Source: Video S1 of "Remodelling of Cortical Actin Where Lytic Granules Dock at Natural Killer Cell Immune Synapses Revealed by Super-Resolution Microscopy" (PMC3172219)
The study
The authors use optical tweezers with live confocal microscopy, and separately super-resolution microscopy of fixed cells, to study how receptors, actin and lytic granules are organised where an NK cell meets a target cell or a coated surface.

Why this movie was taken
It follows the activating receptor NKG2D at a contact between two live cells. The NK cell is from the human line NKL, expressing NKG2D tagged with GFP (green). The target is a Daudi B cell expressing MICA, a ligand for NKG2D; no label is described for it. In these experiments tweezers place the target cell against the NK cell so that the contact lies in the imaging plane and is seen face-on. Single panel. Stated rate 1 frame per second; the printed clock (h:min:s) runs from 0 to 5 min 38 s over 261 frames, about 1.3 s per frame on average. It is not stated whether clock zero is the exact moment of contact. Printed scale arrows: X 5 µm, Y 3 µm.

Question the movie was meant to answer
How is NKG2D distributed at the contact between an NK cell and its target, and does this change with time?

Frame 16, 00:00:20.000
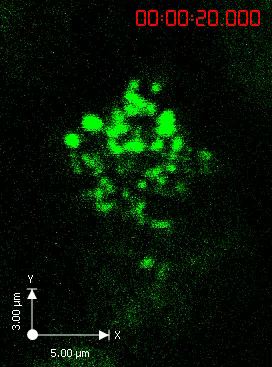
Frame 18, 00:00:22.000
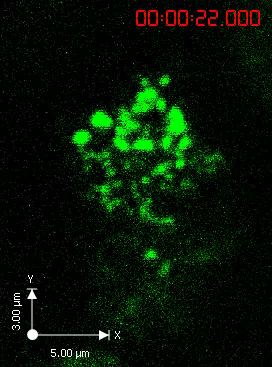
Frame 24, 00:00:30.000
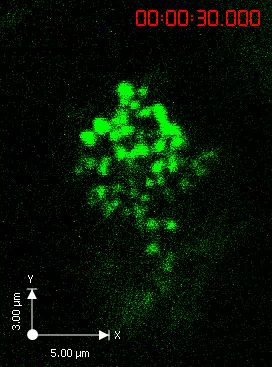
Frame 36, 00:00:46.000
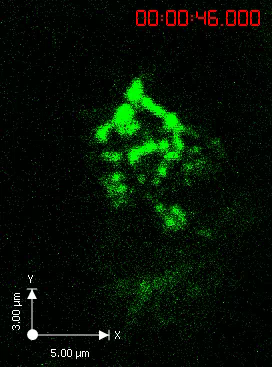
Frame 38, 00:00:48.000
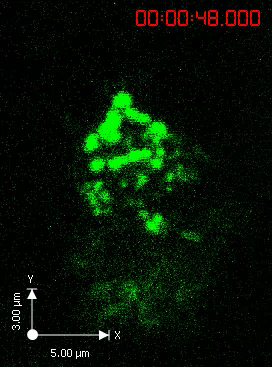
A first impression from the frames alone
A receptor-poor domain seems to come before the NKG2D ring. Frames: by about 20 s a dim gap lies among the bright clusters, and a comparable gap can be followed while the contact slides and turns and the surrounding clusters fuse, break and are replaced; the nearly closed ring appears only at 139-154 s. Inference: the organising element may be the middle (cortex, membrane spacing or a secretory domain) rather than attraction between receptors. The notes report granules gathering inside the ring in companion movies, so the order matters: the domain could exist before granules arrive. Continuity through the mesh stage, when several gaps coexist, is uncertain.

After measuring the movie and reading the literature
Early gap may feed ring's hollow centre
In one filmed cell contact, a receptor-poor gap lies among the receptor clusters about two minutes before the ring closes and probably contributes to its hollow centre, but it is not larger than chance spacing could give at first, and it largely merges with a second gap before the hollow becomes distinctive.

What could not be tested comes first. The movie shows one conjugate and labels only NKG2D. No actin, membrane or granule signal exists in it, and I ran no chance control for the lineage. The cause of the gap, and its order relative to granules, are therefore untested.

The NK cell meets its target with scattered NKG2D clusters, and about two minutes later a closed ring surrounds a dim centre. A dim gap is already there early: at frames 16-22 (20-28 s) a small ringlet encloses one about 0.5-0.7 um in radius. After correcting for sliding, this gap has descendants in the final lumen at 3 of 3 thresholds; at the strictest it is the only early gap that does.

It is not one stable domain, however. At the two lower thresholds three to five early gaps feed the lumen, and the best-parent line runs through the upper gap at one threshold, through a gap below the bar at another, and breaks at the third. The two gaps lie about 2-4 um apart until frame 73, then mostly join as the bar swings aside. Before that, at frames 48-70, the upper gap shrinks and its floor brightens.

Size gives a mixed answer. With the same clusters scattered at random, the upper gap stays within chance at frames 16-36, though frame 36 is borderline (P = 0.07). The lower gap exceeds chance in 4 of 4 frames tested at 16-30, so early spacing is not simply random; dropping dim clusters at that threshold may exaggerate this. The ring centre exceeds chance in 6 of 6 frames tested from frame 90.

The number of gaps falls unevenly from 17 to 1, and the contact outline from 64 to 21 um2. The account I favour, as inference, is that clusters contract and fuse, the mesh coarsens, and a merged gap is retained. Something may hold it open later, from about 1:46 to 2:16.

In Video S2 a distinct dim middle and central Lysotracker appear at the same step, across a clock break and focus change. That neither shows the gap preceding granules nor excludes it. Video S3 starts after the ring.

The source paper reports the inward movement, the ring and granules within it, and leaves the ring's role in making the secretory domain untested. Fig S2A shows Vav1 dots around a dark middle at 30 s. Actin loss before granule arrival is known in T cells (PMC4448150). What remains new is a modest, single-conjugate lineage.

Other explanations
1. A pre-existing central organiser (actin, membrane spacing or secretory domain) excludes NKG2D from about 20 s and places the ring. For: lineage at 3 of 3 thresholds; non-random early spacing overall. Against: upper gap within chance size, partial filling at frames 48-70, merger with another gap. About 0.12.

2. An organiser acting later, about frames 82-106 (1:46-2:16), when the gap widens: granule or MTOC docking, or actin opening. For: timing; in Video S2 the dim middle and Lysotracker appear together. Against: no granule label here; the S2 step follows an 8 s clock gap and a focus change. About 0.15; may act on top of the best explanation.

3. Out-of-plane membrane or focus. For: no membrane dye; the contact slides. Against: core reads 21-37 raw against 5-7 off-cell, though blur from bright walls could supply that. About 0.1.

4. The tracking links unrelated holes. For: overlap rule is permissive, about a third to a half of early holes 'survive' at thresholds 50-70, best lines disagree, no chance control run. Against: same early hole succeeds at 3 of 3 thresholds and can be followed by eye to about frame 66. About 0.25. Rival 4 concerns identity, not cause, so the numbers overlap.

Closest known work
Nearest: PMC3172219 (source; opened in passages): same movement, ring and granule-filled middle. Left as new: only that one early gap in this conjugate has lineage to the lumen, among several.

PMC4448150 (opened in passages): in cytotoxic T cells cortical actin falls within 1 min, before centrosome docking and granule arrival at about 6 min. Same idea of a cleared domain before granules; differs in cell type, in measuring actin, and in TCR clustering centrally.

PMC3463929 (review; opened in passages): NKG2D clusters move centripetally and ring a secretory domain, citing Liu 2009 and Abeyweera 2011, which my searches did not return.

PMC3172191 (opened in passages): NK degranulation in submicron actin-poor regions; no receptor ring timing.

PMC2707003 (opened in passages): NKG2D ligation gives a peripheral actin ring; not this gap.

PMC6591008 (abstract opening only, in search): B-cell receptor clusters move inward and coalesce.

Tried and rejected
Nearest-minimum tracking jumped between gaps. A check gave no output; a check failed on a library argument; cross-correlation replaced it. The large early gap in a check was not used as support, because it is the lower gap and not the one described; its excess over chance is reported as evidence against random spacing. 'First enclosure at 139-154 s' was rejected: a closed ringlet exists at frames 16-22. My first draft said the upper gap was at or below the null median at frames 16-36; that mixed thresholds. At the nearest threshold it is close to the median, slightly above at frame 19, and borderline at frame 36 (P = 0.07), so I have corrected it. Not run: a chance control for lineage, and the size test at a threshold keeping dim clusters. Searches for Liu 2009 and Abeyweera 2011 did not return them.

